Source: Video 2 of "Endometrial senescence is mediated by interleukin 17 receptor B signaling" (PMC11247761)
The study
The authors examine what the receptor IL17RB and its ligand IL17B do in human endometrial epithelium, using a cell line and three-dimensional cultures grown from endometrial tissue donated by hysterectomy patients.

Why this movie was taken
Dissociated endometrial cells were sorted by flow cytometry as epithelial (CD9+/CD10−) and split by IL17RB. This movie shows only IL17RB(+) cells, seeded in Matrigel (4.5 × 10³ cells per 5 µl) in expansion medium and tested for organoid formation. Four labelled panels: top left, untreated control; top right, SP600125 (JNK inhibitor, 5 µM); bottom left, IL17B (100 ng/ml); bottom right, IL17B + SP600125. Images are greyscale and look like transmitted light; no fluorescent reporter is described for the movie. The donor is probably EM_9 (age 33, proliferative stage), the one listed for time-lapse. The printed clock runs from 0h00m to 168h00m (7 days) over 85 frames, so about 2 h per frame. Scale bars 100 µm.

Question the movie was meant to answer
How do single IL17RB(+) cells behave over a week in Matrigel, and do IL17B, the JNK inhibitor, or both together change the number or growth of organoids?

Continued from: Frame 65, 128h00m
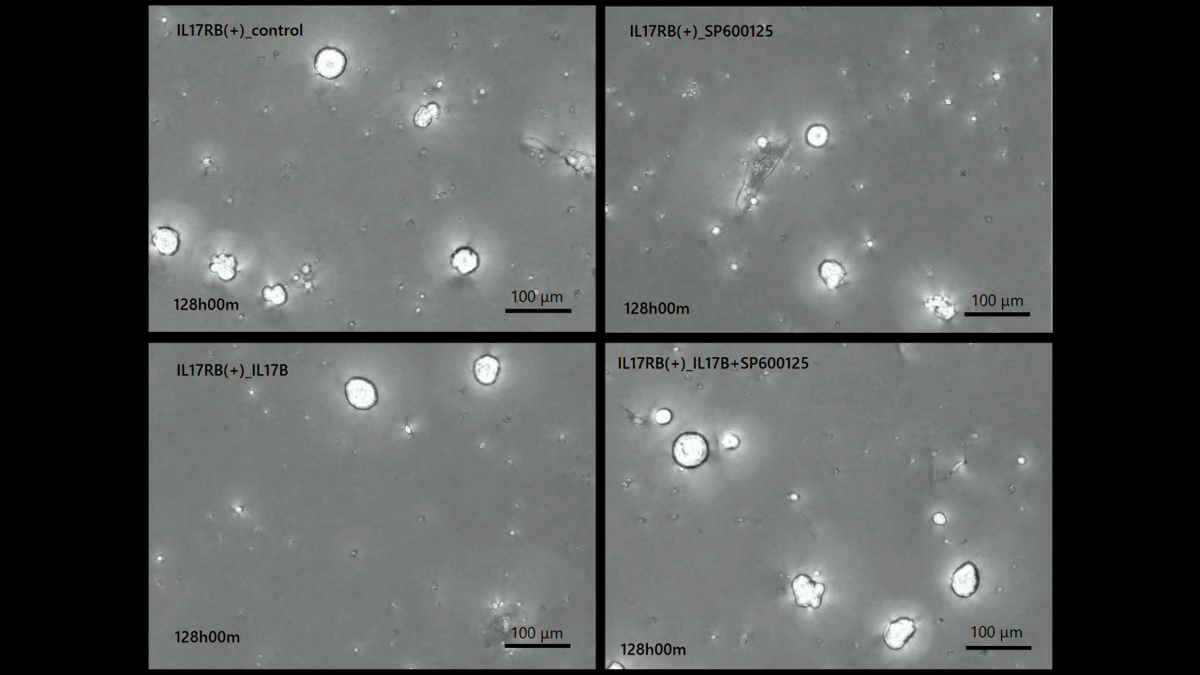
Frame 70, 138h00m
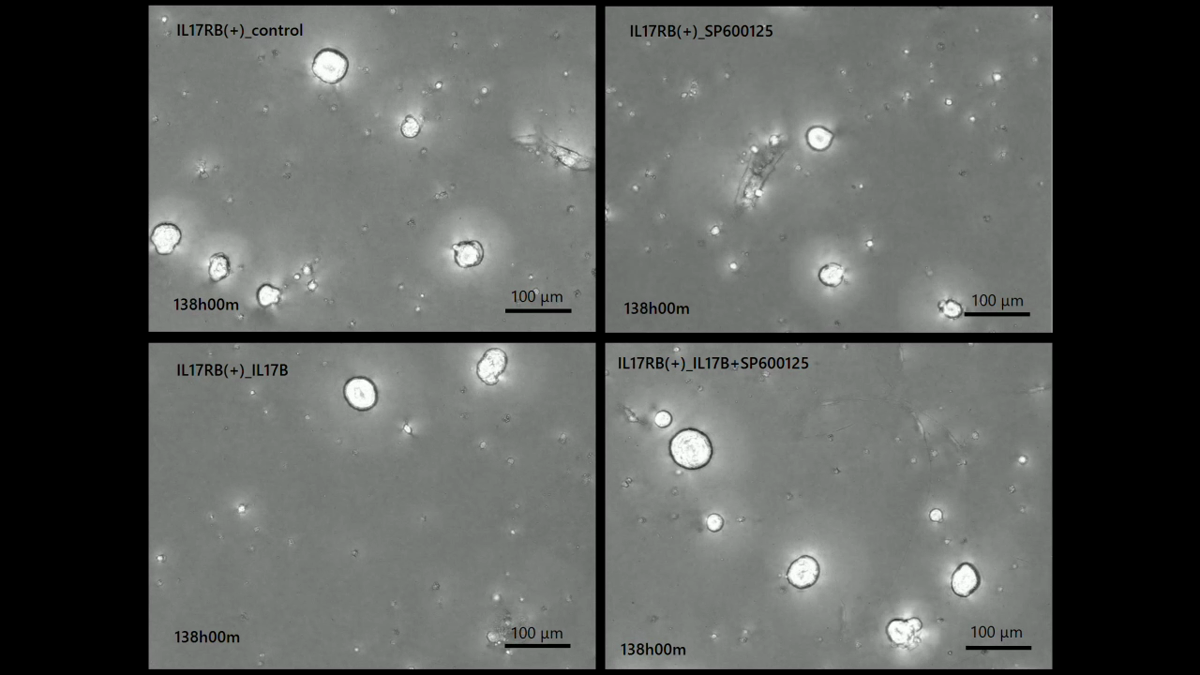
The cohesive founders keep growing, while looser groups move and then recompact. In the combined treatment, the largest founder widens from about 55 to 65 µm, but its inner ring gives way to a grainy texture by 138 h. That weakens my lumen reading and favours a cell-filled body growing mainly by division.

The small body beside it travels roughly 125 µm by 136 h, moving as a two-lobed pair, then stops and rounds up. Loosened cell contacts with integrin-based traction probably drive it. The clover-shaped founder draws into a smooth sphere by 134 h, while another buds at 138 h. The bright round body disappears by 130 h, with slender cells on either side of its place, making mitotic rounding and respreading more likely, though unproven.

With SP600125 alone, the fragmented founder tightens into a smaller body beside loose particles, suggesting recompaction with some cell loss. A control doublet also compacts, and an IL17B founder becomes lobed. Shape cycling thus spans all treatments, which remain unranked.

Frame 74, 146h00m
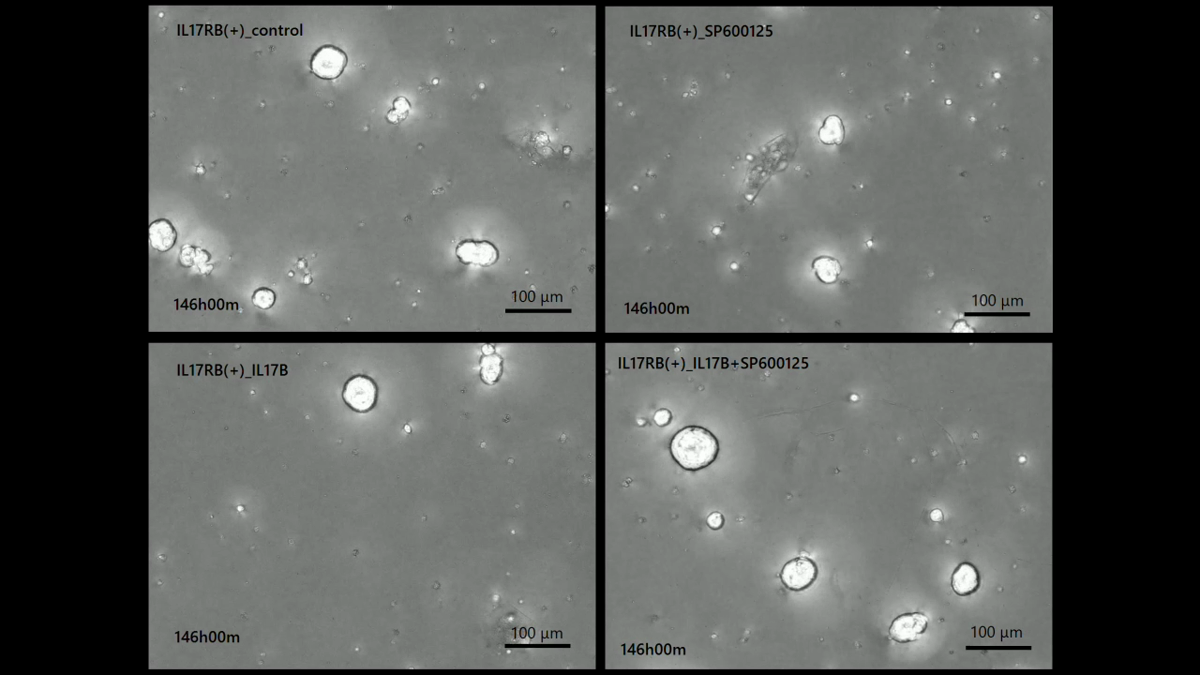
The cohesive founders are reshaping as well as growing. A large control founder stretches from a nearly round body about 45 µm across into a two-lobed one roughly 65 µm long. Its waist appears by 140-142 h and persists as the lobes broaden, so uneven division or cells rearranging along one axis is likely; later frames must show whether it splits or recompacts. Faint streaks in the matrix beside the waist hint at traction. Two smaller control groups loosen and shift 30-40 µm, while another founder rounds up.

The control's spread sheet loses its elongated form at 144-146 h and becomes a granular remnant, through retraction or death.

With SP600125 alone, a founder becomes heart-shaped. The lobed IL17B founder separates into a body with a smaller one beside it. In the combined treatment the largest reaches about 72 µm, still grainy without a clear lumen. A new bright round body appears there near the slender cells at 146 h, another candidate for mitotic rounding or retraction. Treatments remain unranked.

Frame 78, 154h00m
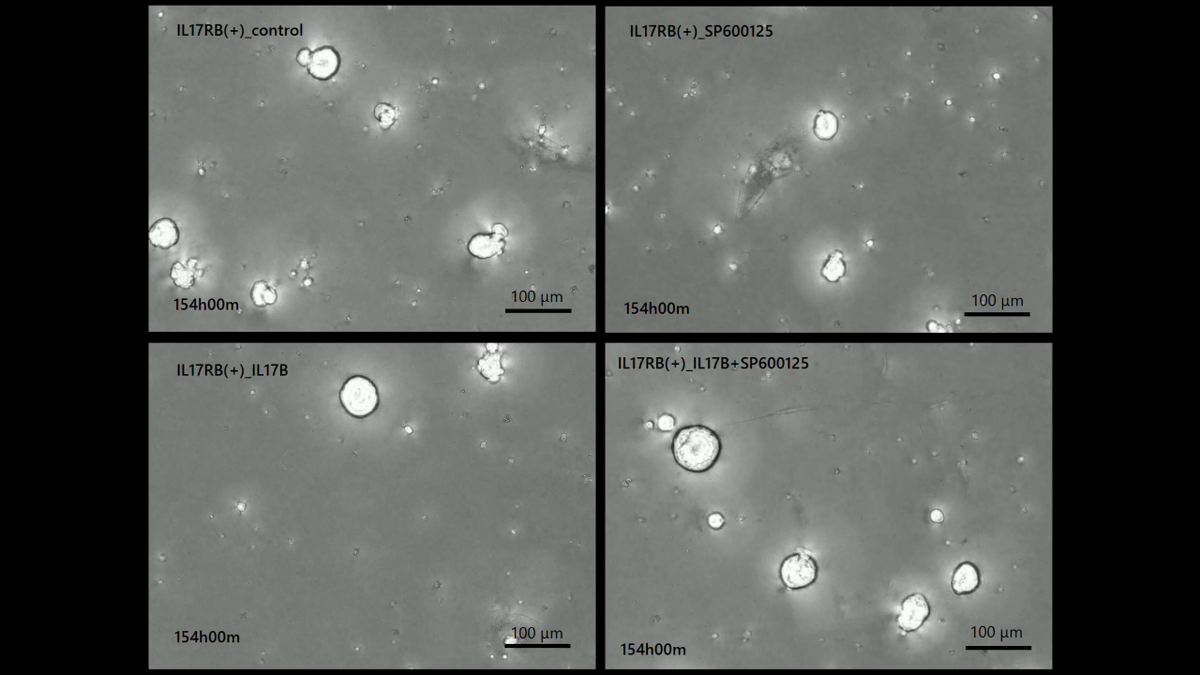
The founders are growing by two routes, smooth expansion and local budding. With IL17B, the round founder widens from about 54 to 61 µm with an even outline, probably by continued division. Its concentric interior marks still do not prove a lumen. The largest combined founder slows, gaining only about 2 µm to reach 71 µm.

In the control, the two-lobed founder neither splits evenly nor fully recompacts: one half becomes an oval while the other shrinks into a small-lobed tip by 150–154 h. Cells probably rearranged into the larger half. The smooth upper founder elongates at 152 h and carries a roughly 20 µm bud at 154 h, and a small round founder becomes bilobed. Weaker local adhesion or cell extrusion could cause such budding. The control sheet extends again by 150 h, so retraction fits its 146 h state better than death.

With SP600125, the heart-shaped founder closes into an oval, while another develops lobes. The combined treatment's bright body is gone by 148 h, and slender cells now lie on either side of its place. This repeats the 128–130 h sequence, so mitotic rounding followed by two spreading daughters is more likely than simple retraction, though no division plane is seen. Treatments remain unranked.

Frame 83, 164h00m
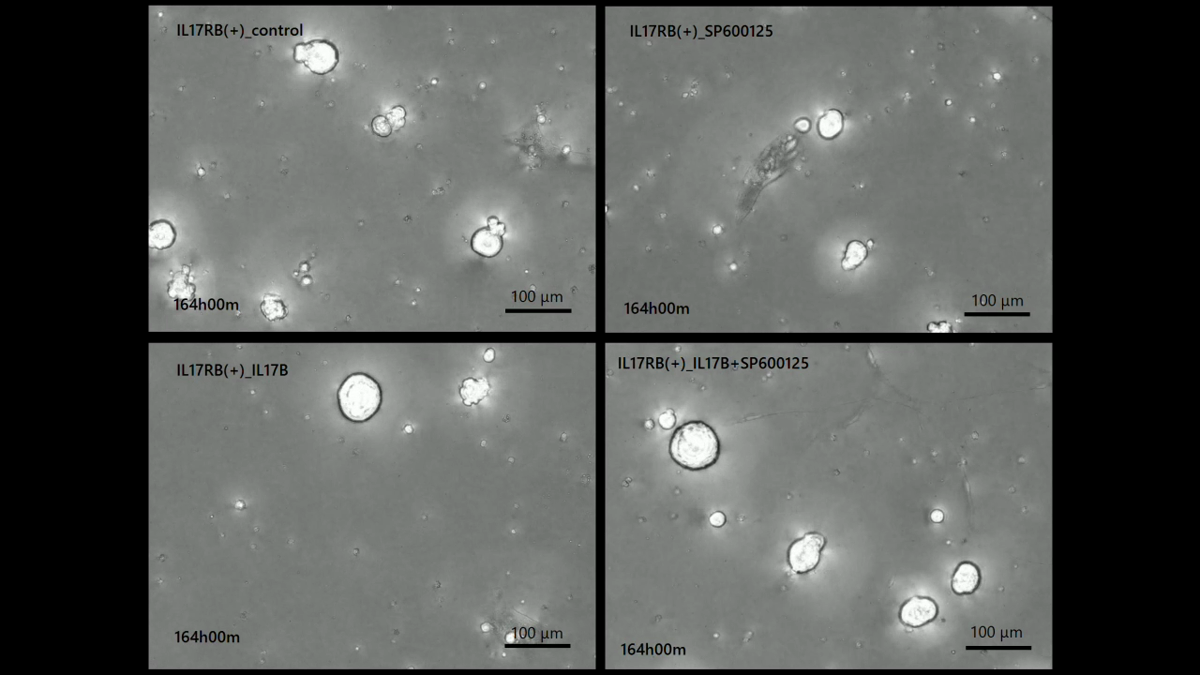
The founders are dividing their behaviour along size and cohesion: the best-organised keep enlarging while smaller groups loosen, move and sometimes regroup. With IL17B, the round founder widens steadily from about 61 to 70 µm without losing its smooth outline, most simply by division, although a lumen is not resolved. The largest combined founder gains only a few micrometres, so its growth remains slow.

In the control, the upper founder draws its bud almost fully in by 156–158 h, but a small cap returns at 160 h on the same side and grows into a broad bulge by 164 h. Such a repeated, reversible bulge argues against cell extrusion there and fits a patch of loose adhesion. A small control founder tightens at 158 h, splits into two bodies by 160 h and is a grape-like cluster by 164 h. The small cluster below the upper founder becomes a rounded, partly translucent, smooth-walled body at 156–158 h, with its bright mass to one side, then separates into a pale sphere and lobed cells; an early fluid space is possible.

The lobed IL17B body moves about 45 µm, leaving its small companion behind. The lower SP600125 founder shifts nearly 40 µm and partly recompacts, while a combined founder stretches and buds, so motility persists under inhibitor. Small round bodies appear between the SP600125 sheet and its neighbour by 160 h, their origin unclear. Treatments remain unranked.

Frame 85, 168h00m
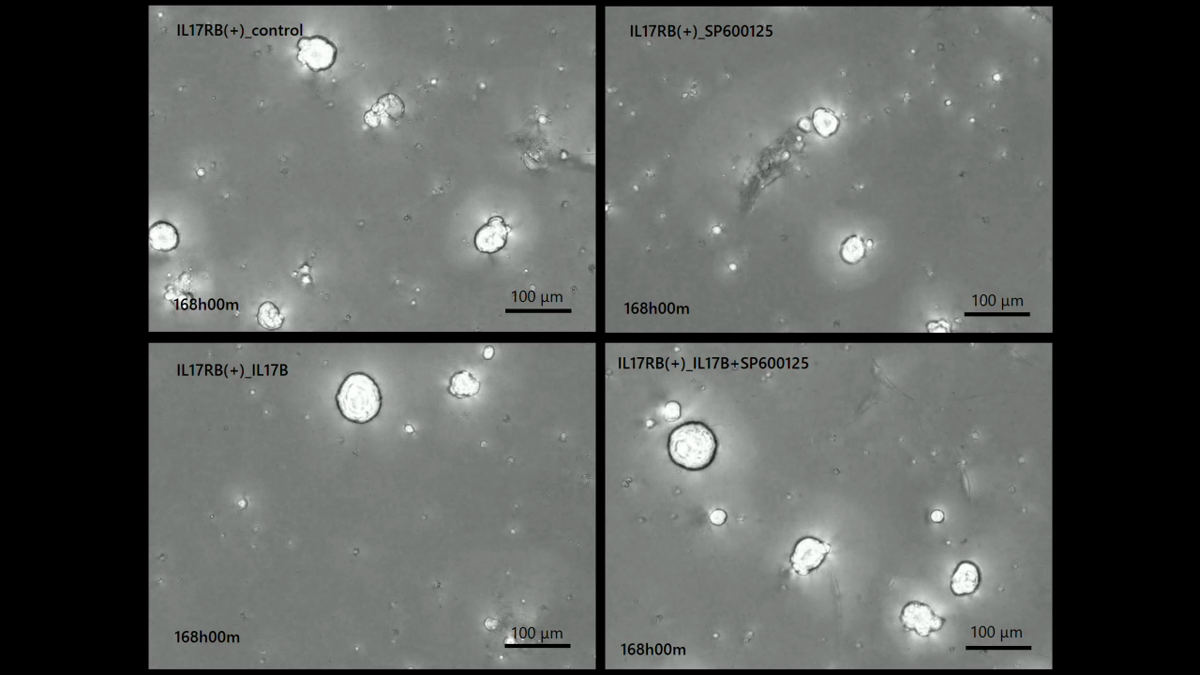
At the end of the week the founders are still cycling between loose and compact states, with no general settling into smooth, lumen-bearing organoids. In the control, the right-hand founder draws its lobed tip closer by 168 h, the upper one folds its bud into a bumpy outline, and the lower-left cluster scatters into paler remnants, probably through dispersal or death. With SP600125, the lower founder rounds up while its neighbour turns lobed. A combined-treatment oval becomes lobed, so the cycle continues in the presence of the inhibitor.

The small control cluster that had turned partly translucent now opens a clear space by 166 h and carries a pale, thin-walled vesicle about 42 µm across at 168 h, with lobed cells at its base. Fluid secretion into a lumen is possible, and ballooning of one cell is the alternative. The similar combined-treatment vesicle collapsed by 48 h, yet its body stayed compact, moved and is still there at 168 h, so such a vesicle need not mark a dying cell.

The two largest founders, with IL17B and combined treatment, barely grow over these 4 h, at roughly 70 µm. Both received IL17B, but one field per condition cannot rank treatments.

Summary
Dissociated endometrial epithelial cells can rebuild multicellular bodies in Matrigel by surviving, gripping the matrix, dividing and holding together, probably through integrins and cadherins. At 0 h, dozens of mostly single cells per field were small and round. By 22 h a few had flattened or become elongated and motile, and others were doublets. By 66 h a minority had become compact founders about 23–37 µm across, while most bodies stayed small or disappeared.

Founders in every condition alternated between lobed and compact shapes, mainly from about 60 h, some migrating tens of micrometres. A control founder recompacted by 80 h, then spread by 106 h; an SP600125 cell that flattened within 8 h became a chain, then a sheet; an IL17B cluster flattened at 110 h and regrouped by 120 h before breaking up. Other founders kept growing: the largest IL17B body widened from about 27 µm at 66 h to 70 µm at 164 h, and the largest combined-treatment body from about 31 to 70 µm by 146 h, then slowed. Division is the simplest cause. No lumen was convincingly resolved, although one combined-treatment body inflated and collapsed twice by 48 h and survived, and a control cluster ended with a thin-walled vesicle.

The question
The movie answers partly. It shows clearly that some IL17RB(+) cells, or small groups, build growing multicellular bodies without added IL17B, and that growth, motility and recompaction all continue in SP600125 (66, 120, 168 h). It cannot show whether treatment changes number or growth. At 168 h, large bodies number about four in control and combined fields and two or three with SP600125 or IL17B. Starting numbers differ: about 27 bright cells in control, 33 with SP600125, 18 with IL17B and 23 combined, so the SP600125 field gives the lowest yield, though from very few bodies. The two largest bodies, about 70 µm, both received IL17B, one with inhibitor; SP600125 alone has the smallest large bodies, about 40 µm. That only hints at stimulation, from one field each. JNK inhibition was not verified, and SP600125 also hits other kinases [PMC5817830].

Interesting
1. Founders reversibly loosen and recompact, even with SP600125. Lobed bodies also appear in the companion movie of IL17RB(−) cells, so lobing is not special to IL17RB(+) cells. Contractility and cadherin turnover may let cells rearrange or migrate together. I am confident of the shape changes, not the mechanism. Live E-cadherin and F-actin reporters, with myosin inhibition or cadherin blockade, would test it.

2. Early size does not predict final size. In the combined field, the largest founder at 66 h, about 37 µm without its bud, stopped growing near 45 µm by 106 h, while one about 31 µm reached 73 µm. Founders may differ in progenitor state or retained cells; I am moderately confident. Single-cell seeding, nuclear tracking and lineage barcodes would test it.

3. Some cells spread as thin processes or sheets instead of forming spheres, in all four fields. In the combined field, slender cells twice gave way to a bright round body (128 and 146 h), followed 2 h later by slender cells on either side, so they probably divide. They could be epithelial cells with a plastic, migratory state or stromal contaminants. Spreading is certain, identity is not. Staining for EPCAM, cytokeratin, vimentin and CD10 after imaging would distinguish them.

